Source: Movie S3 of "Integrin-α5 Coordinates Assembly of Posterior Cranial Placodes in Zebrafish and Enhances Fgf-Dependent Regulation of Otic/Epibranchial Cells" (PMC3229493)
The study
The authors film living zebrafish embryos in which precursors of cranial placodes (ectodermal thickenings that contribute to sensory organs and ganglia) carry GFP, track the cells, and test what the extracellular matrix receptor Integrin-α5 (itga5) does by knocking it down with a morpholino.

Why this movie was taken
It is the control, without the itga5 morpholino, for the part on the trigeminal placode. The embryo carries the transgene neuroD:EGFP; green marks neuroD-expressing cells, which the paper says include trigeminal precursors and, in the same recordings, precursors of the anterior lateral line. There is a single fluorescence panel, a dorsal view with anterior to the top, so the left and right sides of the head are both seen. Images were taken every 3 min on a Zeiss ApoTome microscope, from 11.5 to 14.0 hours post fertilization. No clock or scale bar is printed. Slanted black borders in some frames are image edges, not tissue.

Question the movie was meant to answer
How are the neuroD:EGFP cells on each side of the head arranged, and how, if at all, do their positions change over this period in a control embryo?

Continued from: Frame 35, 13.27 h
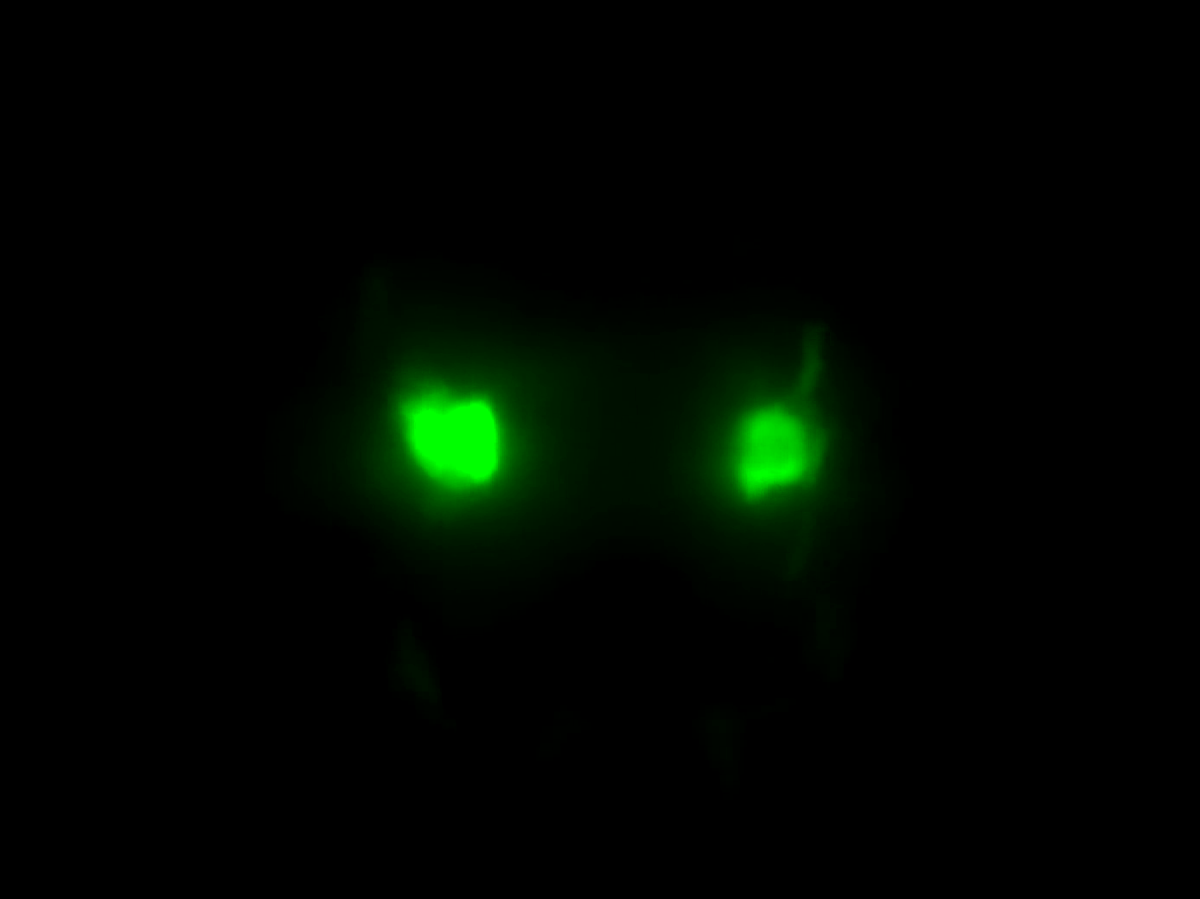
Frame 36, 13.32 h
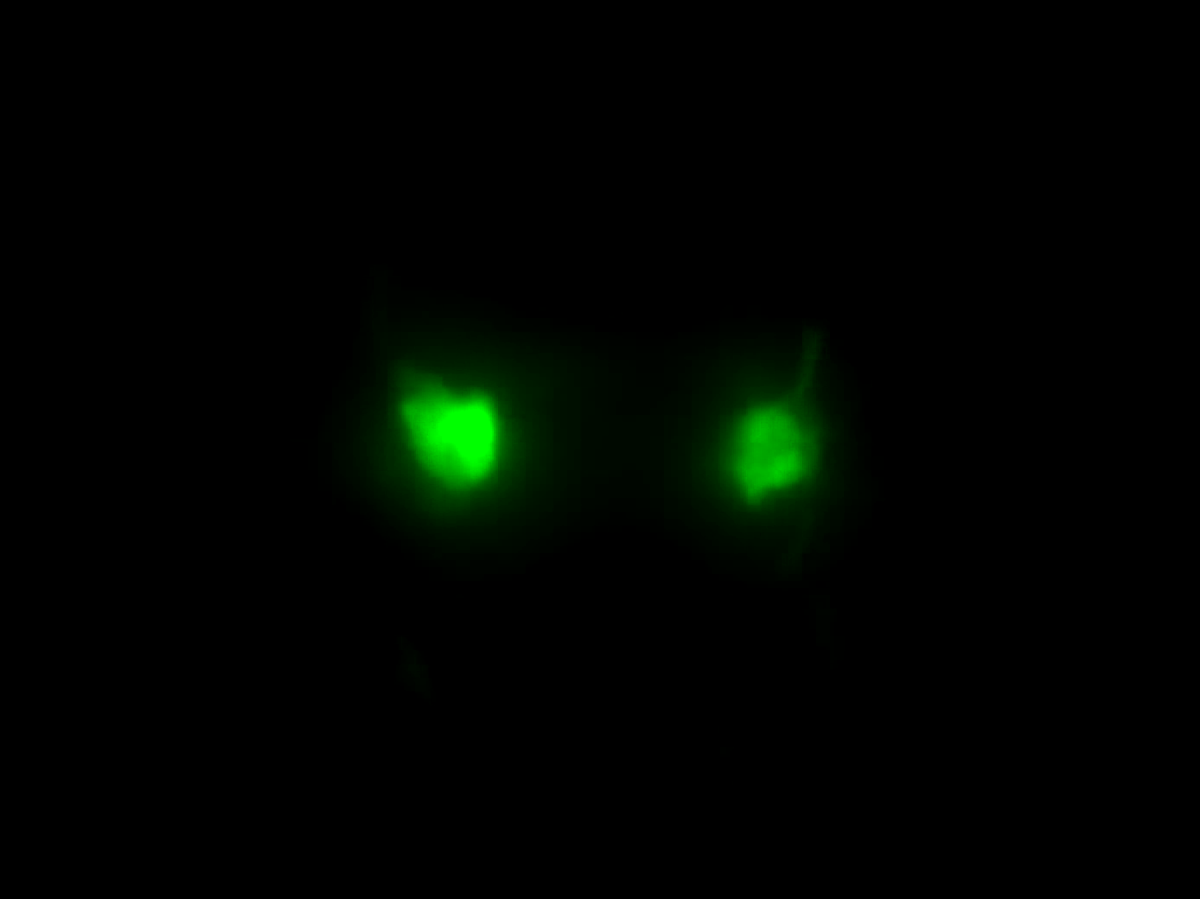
The clusters hold their positions and compact form over these three minutes, so the precursors now look like cohesive groups with little net migration. The gap between the two sides barely changes, and the right anterior straggler stays attached with its far end in place, so its entry remains stalled.

All the EGFP signals dim together, too fast for protein loss, so focus or exposure is the likely cause. With less glare, the left cluster shows a bright medial core and dimmer anterolateral cells, perhaps later arrivals with less EGFP or cells at another depth. Its anterior corner still projects, so the last cells are less fully absorbed than I suggested. The right cluster's posterior-medial point persists as its brightness falls, supporting a real protruding cell or group edge.

The faint posterior patches also fade, the left lateral one least, but no more than the shared dimming predicts. Their fading therefore says nothing about their neuroD expression, and their earlier brightening still stands.

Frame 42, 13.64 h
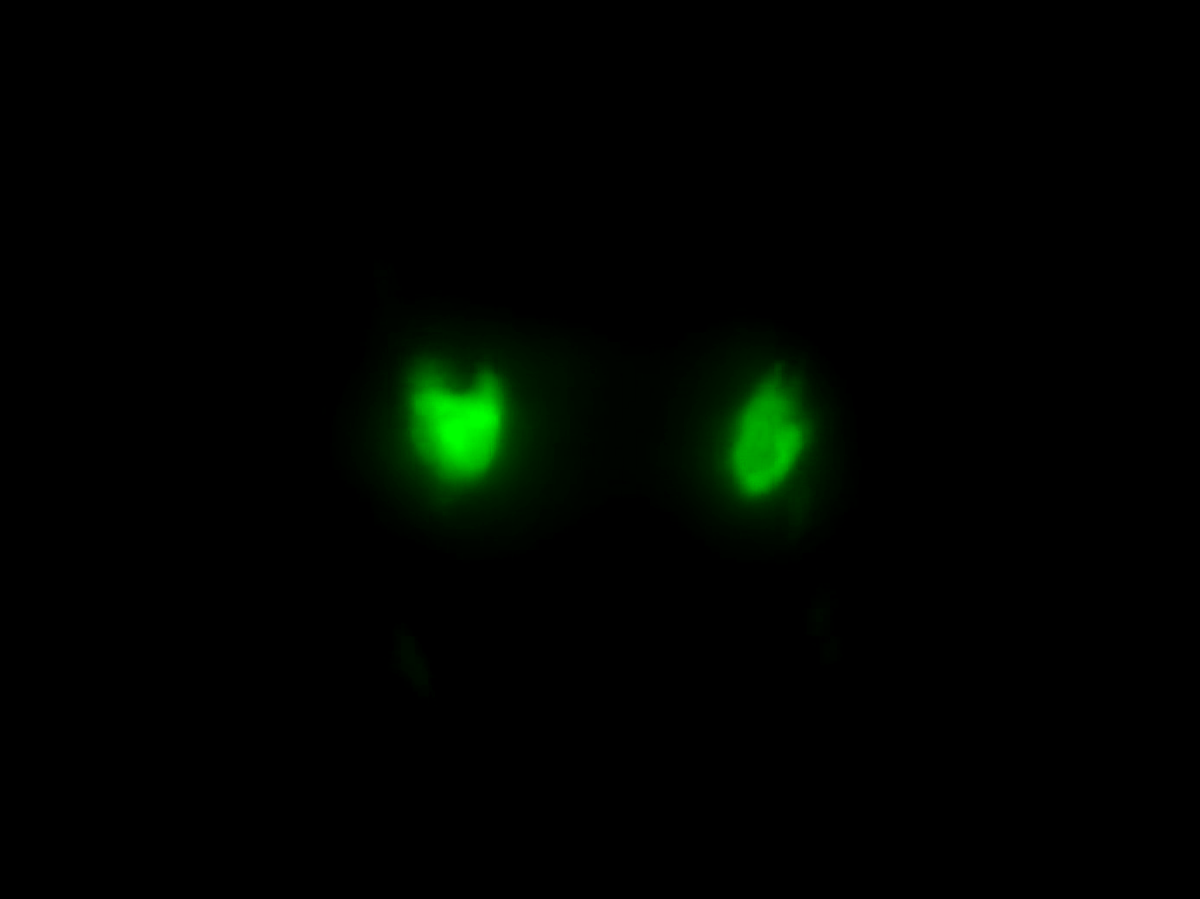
The clusters are remodelling internally and extending anteriorly, with little net migration. On the embryo's right, the straggler I called stalled resumes its entry: its strand shortens and thickens from 13.38 h, becoming a short spur by 13.53 h and part of a tapered anterior end by 13.64 h. Retraction into the cluster again favours a crawling cell over an axon, although fading could hide its thinnest part. The posterior-medial point rounds off by 13.38 h, so it was a transient protrusion or group edge, and the cluster lengthens into an oval along the head axis.

On the left, the anteromedial corner extends forward from 13.43 h, leaving a notch beside the dimmer anterolateral cells. Cells there are probably protruding or rearranging, so compaction is not simply steady rounding.

The gap between clusters narrows only slightly, mainly from the left, with weak midline transport continuing. After a further overall dimming at 13.38 h, the posterior lateral patches recover near their earlier sites and by 13.64 h gain brightness faster than the clusters do, supporting real cells that are probably accumulating EGFP.

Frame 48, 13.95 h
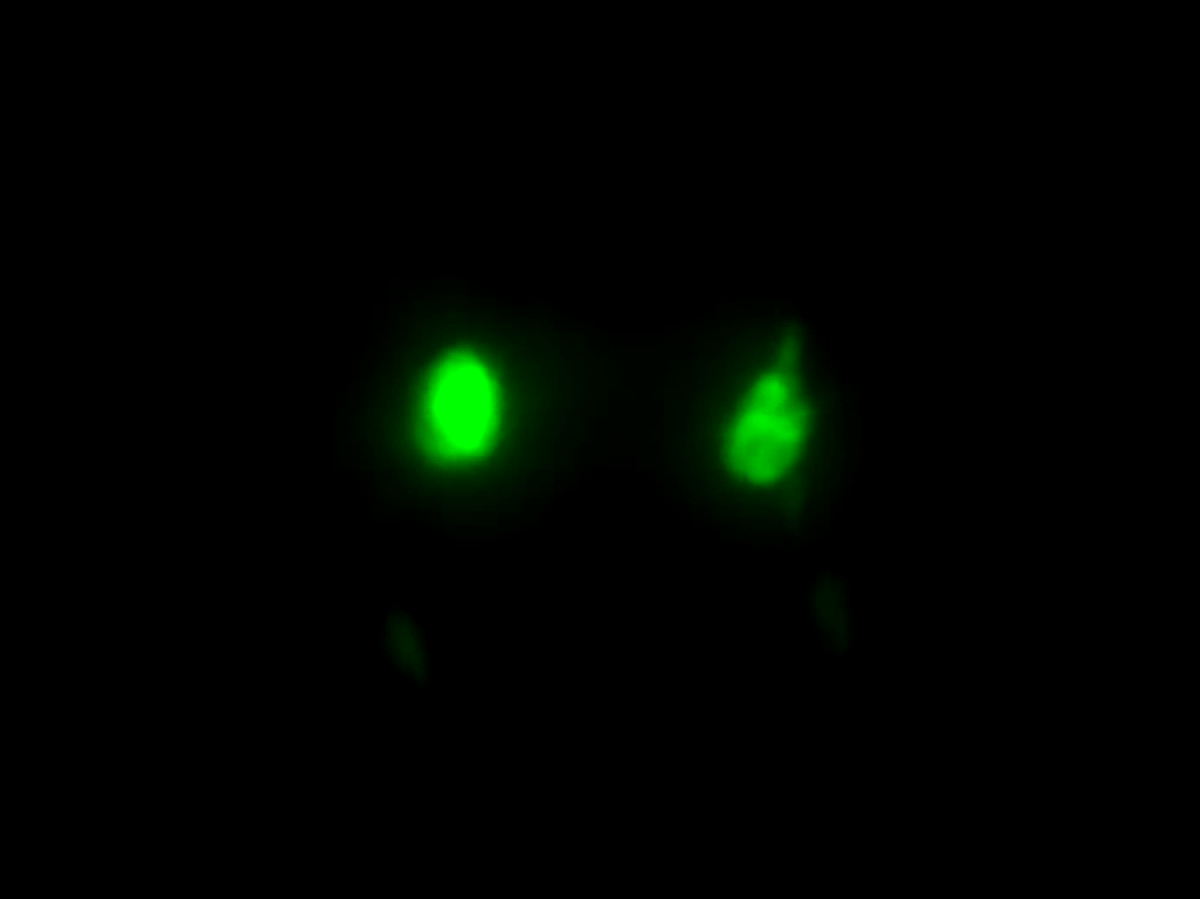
The precursors have settled into one cohesive cluster per side, with the left completing compaction while the right still remodels its anterior end. On the embryo's left, cells fill the anterior notch by about 13.74 h, and the anterolateral cells draw in until a smooth oval remains by 13.90 h. Adhesion and cortical tension probably drive this rounding, though glare from the brightening core may hide irregular edges.

On the right, an anterior strand lengthens steadily, beyond the slight forward shift shared by all labelled groups, and rounded subdivisions, probably cells, become clearer. It could be a new protrusion, perhaps an early process, or a dim straggler coming into focus. The retraction I inferred earlier is therefore less certain as evidence of final entry.

The clusters barely approach each other, so midline transport has almost stopped. The paired posterior patches brighten gradually into spindle-shaped groups, strengthening the case for rising neuroD:EGFP, possibly in anterior lateral line precursors, although focus may contribute.

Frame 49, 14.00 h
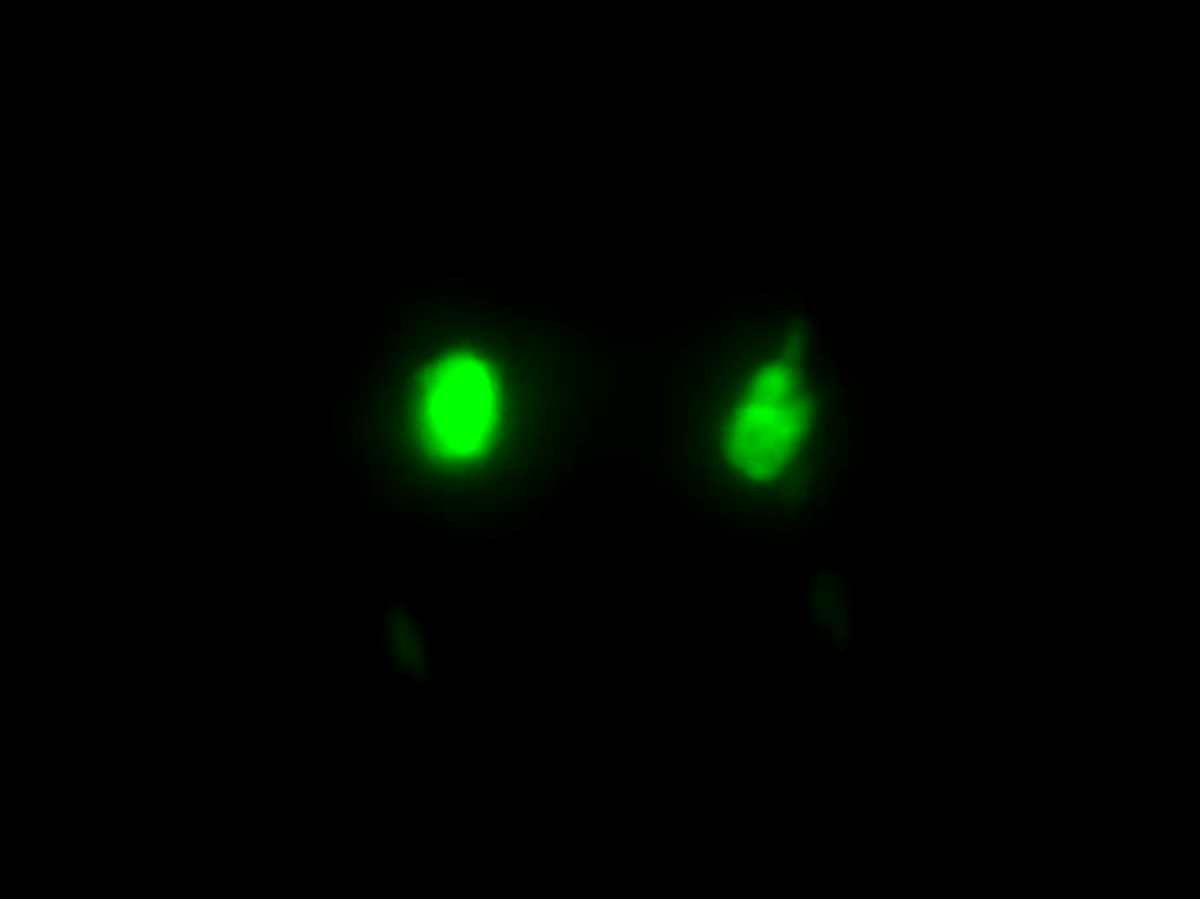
The clusters hold their place over these last three minutes, so the precursors end the recording as two cohesive groups still making small internal adjustments. On the embryo's right, the anterior lobe advances slightly more than the small forward drift shared with the posterior patches, and its boundary with the main body sharpens, probably as one or a few cells shift within the group. The anterior strand persists but does not lengthen further, so whether it is a protrusion or a straggler stays open. On the left, a faint anterolateral shoulder shows again, so compaction there is less complete than I suggested. The gap between sides is unchanged, and the posterior patches brighten only marginally.

Across the movie, both elongated fields condensed along the head axis and toward the midline. The anterior cells travelled backward while the cores mostly rode the forward drift of the whole head. That relative movement favours active assembly, perhaps by crawling on fibronectin through integrin-α5 and then adhering, with some transport by surrounding tissue possible. This control alone cannot show that the receptor is required.

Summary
Trigeminal precursors that already express neuroD:EGFP assemble from two loose fields into one compact group on each side of the future brain, the probable forerunners of the trigeminal ganglia. At 11.50 h the embryo's right side carries a chain of separate cells and the left a dense band with outlying strands. By 12.12 h lateral cells have joined the posterior cores and middle cells are crowding together. From about 12.3 to 13.0 h anterior cells move back onto cores that mostly ride the forward drift of the whole head, leaving compact clusters by 13.06 h. These also draw closer across the midline, slowly after about 13.1 h. Until 14.00 h the cells mainly rearrange within ovals elongated along the head axis, while faint lateral groups behind them brighten.

Stretching, and backward movement of anterior cells against the head's drift, suggest active migration, probably followed by adhesion and compaction. Passive transport toward the midline remains possible, but the faint inner hindbrain cells behind do not converge. Crawling on fibronectin through integrin-α5 is plausible but untested here. Stepwise changes in exposure, display or focus make EGFP levels unreliable unless compared within a frame.

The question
In this control, precursors begin as elongated bilateral fields (11.50 h) and condense along the head axis and toward the midline. Local groups have formed by 12.12 h, one compact cluster per side by 13.06 h, and both clusters hold together through 14.00 h. Each field shortens to roughly 30–40% of its starting length, excluding the right anterior strand. The gap between sides narrows by about 40%. The right group appears to move most, but the whole head also drifts toward the embryo's left; allowing for that drift, the two sides approach the midline by roughly similar amounts.

The movie answers the arrangement and position question clearly at group level. It answers only partly for individual cells, which blur together, and for active versus passive movement. It cannot show that integrin-α5 is required.

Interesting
1. Anterior precursors travel back to a core that nearly keeps its place relative to the hindbrain. The relative movement is clear, its cause uncertain. Adhesion or a local attractant could explain it: in other work, chemokine signalling (Cxcr4b) and cadherins support trigeminal assembly, and olfactory placode cells converge along the head axis actively while their sideways displacement is passive (PMC5561127). Mosaic loss of either cue, with labelled neural tissue as a motion reference, would separate guidance, adhesion and passive transport.

2. The right cluster's anterior strand shortens, then lengthens from about 13.64 h, while a dim spot behind the cluster, distinct from about 12.3 h, elongates and persists to the end. A faint streak also lies ahead of the left cluster from about 12.7 h. They could be protrusions, early processes or stragglers. Confidence is low, because these signals are near the detection limit. Confocal stacks with sparse membrane and nuclear labels would distinguish these.

3. Paired posterior lateral groups stay apart from the trigeminal clusters and, from about 13.4 h, brighten faster than the clusters do. Separation is clear and rising EGFP is likely; identity is uncertain, because they could be anterior lateral line precursors or, as other work shows for some neurogenin1-positive cells anterior to the ear placode, future ear neurons (PMC5476427). Placode-specific markers, photoconversion lineage tracing and constant-exposure imaging would test identity, mixing and onset; transplanting labelled cells between groups would test selective adhesion.

